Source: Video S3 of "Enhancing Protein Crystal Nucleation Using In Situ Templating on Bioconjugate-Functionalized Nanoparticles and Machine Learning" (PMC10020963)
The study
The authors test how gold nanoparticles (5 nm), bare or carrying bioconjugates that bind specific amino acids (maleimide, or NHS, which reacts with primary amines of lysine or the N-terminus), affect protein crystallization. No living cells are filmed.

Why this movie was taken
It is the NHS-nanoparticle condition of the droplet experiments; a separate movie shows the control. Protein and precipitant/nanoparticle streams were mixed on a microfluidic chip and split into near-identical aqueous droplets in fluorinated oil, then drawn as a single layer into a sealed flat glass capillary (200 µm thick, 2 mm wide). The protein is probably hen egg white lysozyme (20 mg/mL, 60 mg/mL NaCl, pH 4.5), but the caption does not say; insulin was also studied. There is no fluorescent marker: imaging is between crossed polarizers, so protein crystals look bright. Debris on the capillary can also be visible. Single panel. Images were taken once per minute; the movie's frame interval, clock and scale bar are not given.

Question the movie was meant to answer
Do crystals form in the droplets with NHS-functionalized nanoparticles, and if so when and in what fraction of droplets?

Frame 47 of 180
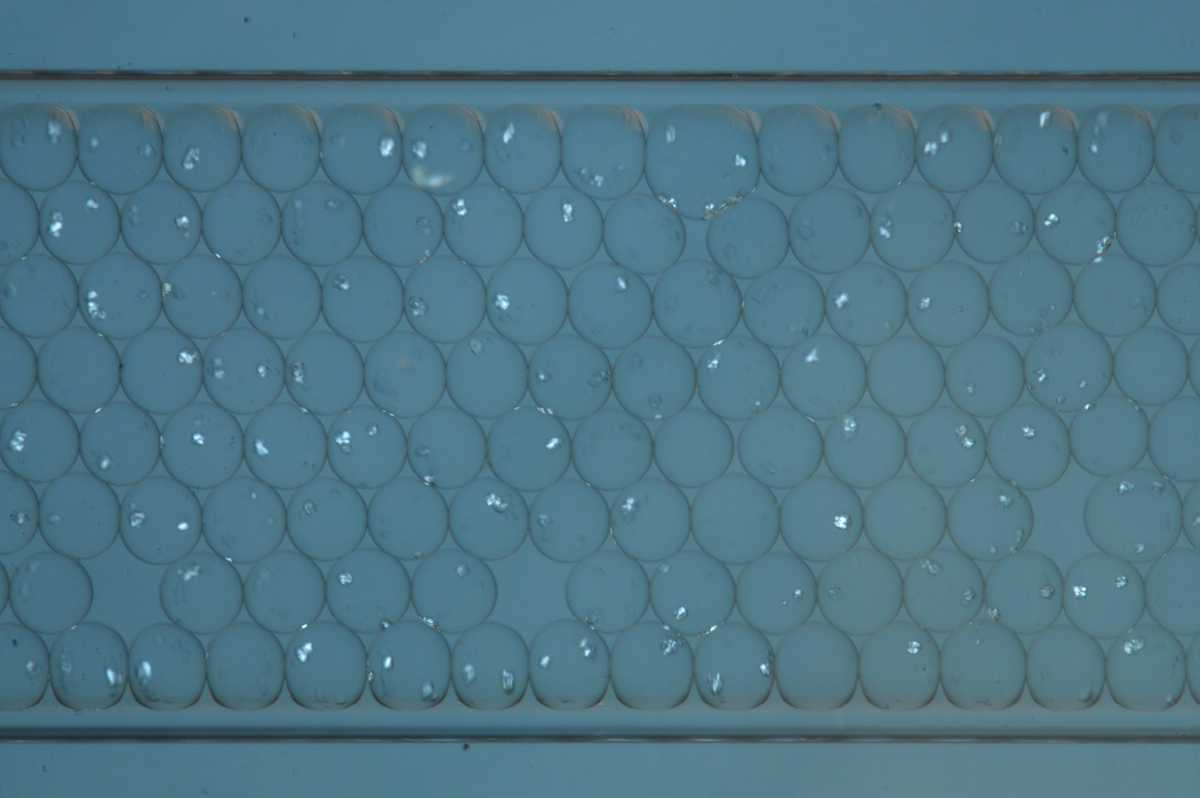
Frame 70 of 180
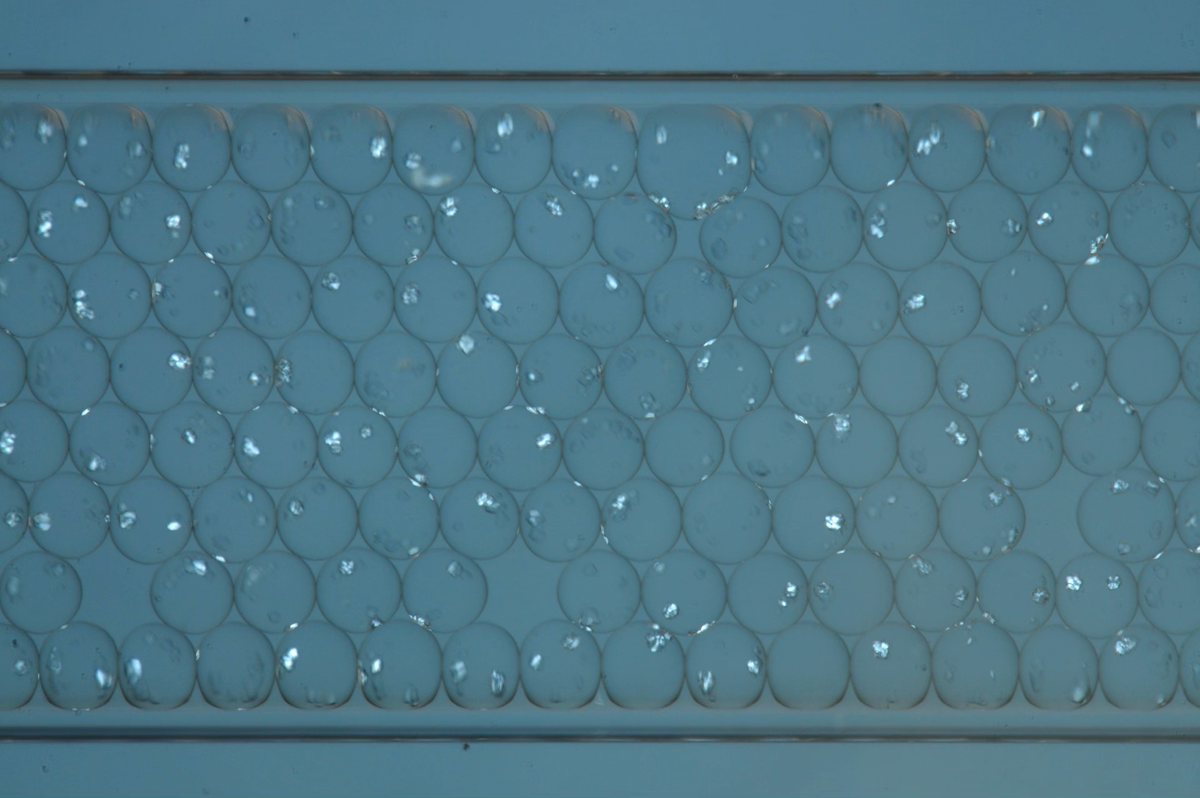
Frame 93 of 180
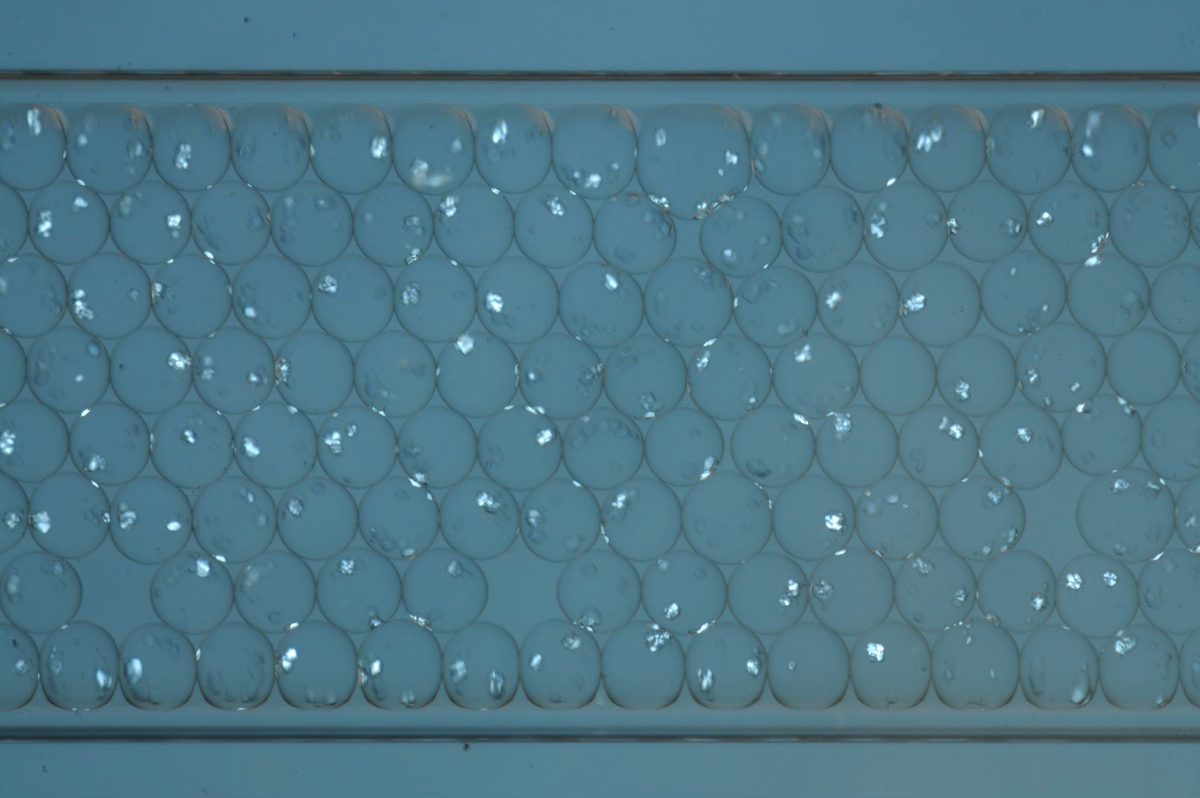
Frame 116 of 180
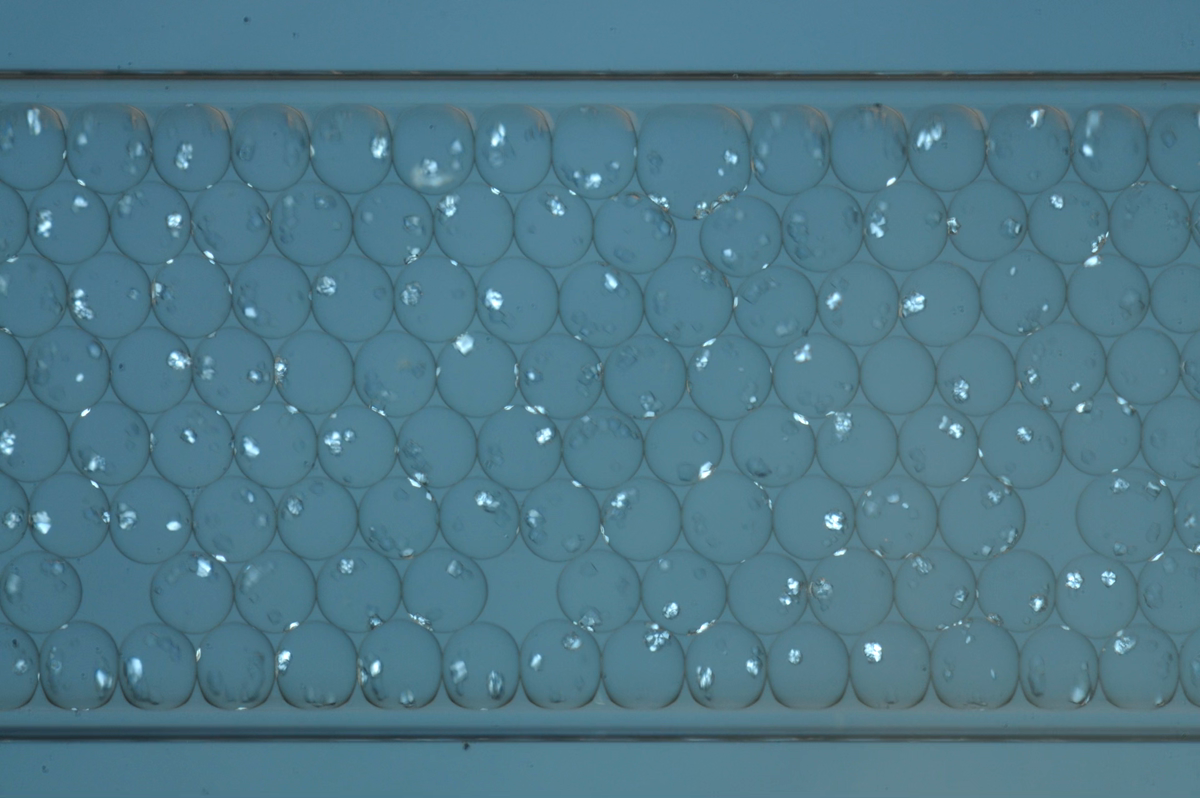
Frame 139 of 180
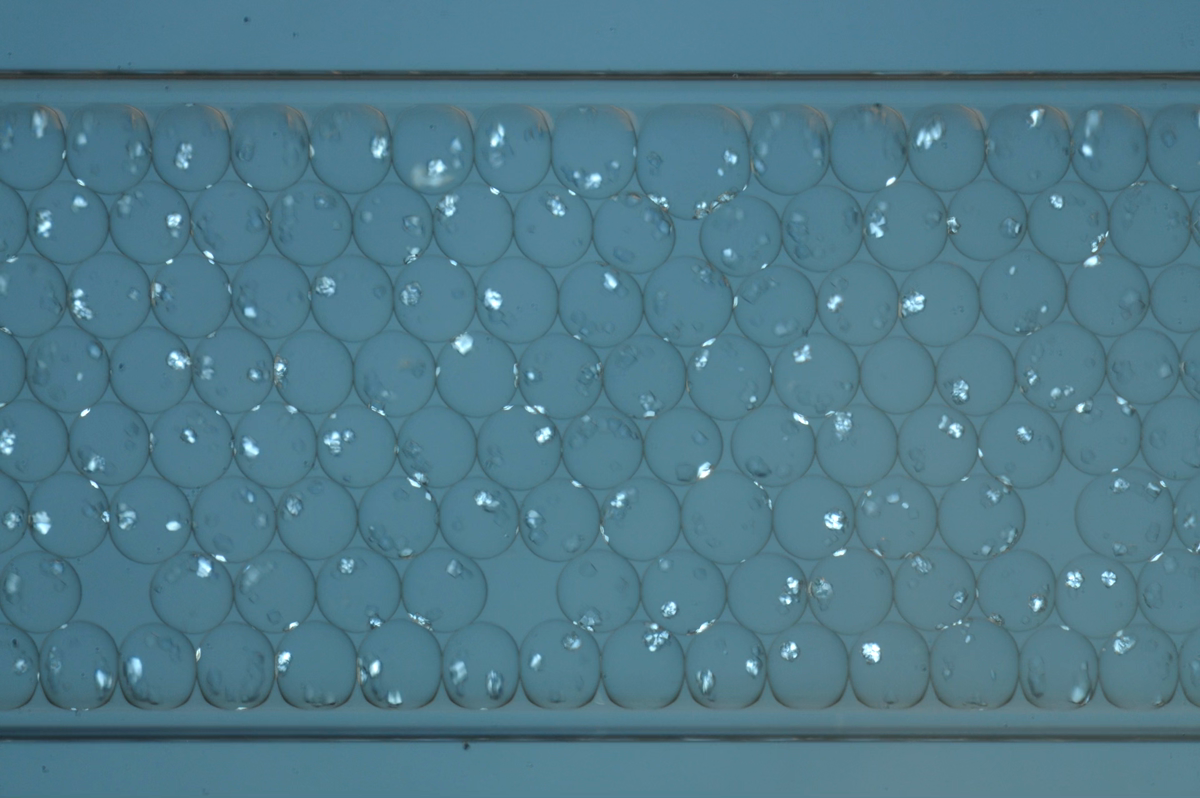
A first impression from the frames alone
Bright lens-shaped contact bodies seem to favour oblique contacts; bodies at side-by-side contacts look dim and granular. Seen: in the close-ups most compact bright lenses lie along oblique contacts between rows. Several bodies at same-row contacts (third and fourth rows) stay dull, granular and differently tinted. Established: a birefringent crystal is extinguished when its vibration axes parallel a polarizer, so brightness depends on orientation. Inference: if contact crystals grow flattened along the interface, contact geometry would set their optic axis, so a brightness count would miss those on some contacts. This could mean interface-templated or confinement-shaped growth. Polarized refraction at oblique edges, or more oblique contacts simply being available, could also produce the bias.

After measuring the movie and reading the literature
Crystals between droplets look dimmer at side contacts
By the end of the movie small crystals sit between touching droplets about equally often at every contact direction, but those at side-by-side contacts look dimmer, perhaps because crossed polarizers darken crystals lying along a polarizer axis and perhaps because those edges are darker anyway.

The test that would settle this, rotating the polarizers, was not filmed, and one that could be run went against the simple reading: once a crystal is known to sit at a side or oblique contact, its long-axis angle no longer predicts its brightness (p=0.33). The cause is therefore open.

What is seen is narrower. Late in this movie of one raft, flattened crystals appear where protein droplets touch. At the end they occupy 19 of 71 side-by-side contacts and 51 of 168 oblique ones (p=0.64). Oblique lenses look commoner mainly because a packed raft has more oblique contacts. Earlier, side contacts do lag, 6 of 71 against 39 of 169 at frame 60, through later growth or later detection.

Brightness differs. Among occupied contacts, 8 of 19 side and 39 of 51 oblique ones exceed 80 grey levels (p=0.010), with medians of 74 and 117; the nearly unsaturated red channel agrees. The reader's dull, granular, tinted class is not confirmed: granular bodies occur on both kinds of contact and tint hardly differs.

Two explanations remain. The first is ordinary extinction, about 50%. The crystals lie along the interface, median 9 degrees off, pooled brightness peaks near 47 degrees (p=0.022), and the clearest round clusters carry dark crosses near the image axes, though two irregular ones do not. Elongated interior crystals behave similarly (n=26), so nothing special about the interface is needed. Against it, there is no trend within oblique contacts and the size-controlled effect includes zero.

The second, about 35%, is that side contacts are darker and tighter from the start: -33 against -21 before any crystal exists, with smaller gaps. Adding those 12 levels back leaves p=0.028; adding 16 leaves p=0.09. Narrow bodies are equally bright at both contacts. Both causes may act together. Bare edges alone do not make lenses: 0 of 216 crystal-free contacts in frame 6 were bright.

The control has 14 contact bodies and shows no such contrast. Rim crystals gather at contacts, 65 against 8 here and 10 against 1 in the control.

The supplement already states that brightness depends on orientation and that crystals sit at droplet edges; no text or figure examined measures contact angle. Of 78 droplets, 9 have bright crystals only at the rim, so an effect on droplet scoring is possible but untested. Modest interest.

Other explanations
(1) Darker, tighter side contacts, about 35%, and probably contributing: crystal-free contacts dip to -33 (side) vs -21 (oblique) in frame 6 and -39 vs -24 in the control; fitted gap 0.0 vs 1.1 px, p=0.0006. Adding 12 grey levels back to side bodies weakens the contrast to p=0.028, adding 16 to p=0.09. Side bodies are also narrower (3.4 vs 4.9 px) and at narrow width brightness is equal (77 vs 72, n=6 and 18), which favours this rival. Against it: control side contacts are equally dark without a tighter gap (p=0.18), and 12 of a 43-level difference is not all of it. (2) Interface-templated or confinement-shaped growth that sets the optic axis, about 10%: allowed, with no direct support. (3) Only more oblique contacts: explains the final count impression (19/71 vs 51/168), not brightness. (4) Refraction or depolarization at bare oblique edges creating the lenses: rejected, 0 of 216 crystal-free contacts above +25 in frame 6, and 1 of 166 in control frame 120. (5) Saturation: rejected, red channel agrees.

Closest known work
PMC10020963 (source; opened) is the nearest: it states orientation-dependent brightness and droplet-edge crystals. Left as new: only the measured contrast between side and oblique contacts in this one raft. PMC4174877 (opened, passages around search words): protein crystals in HFE7500 emulsions with a PFPE-PEG surfactant said to protect protein from adsorbing at the interface; preferred orientation not a major problem for glucose isomerase; no inter-droplet contacts in those passages. PMC4211130 (opened, passages): flat insulin crystals align on solid supports, cuboidal lysozyme crystals do not, which counts mildly against templated orientation of lysozyme. Extinction is textbook optics. Other hits of checks were read as abstracts only and none matched.

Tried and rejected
Frame-41 statistics on frame-180 positions (raft still moving) were discarded and redone with own positions. Roughness detector: at low thresholds it flags almost all side contacts because of dark rims, at >8 it gives 23/71 vs 56/168. First cluster crops mislocated, redone. Length-matched bins: side dimmer in each, n=3-8 side bodies. The angle and threshold tests are several and uncorrected; p=0.02-0.03 values are weak. Wall-contact bodies viewed but not scored.

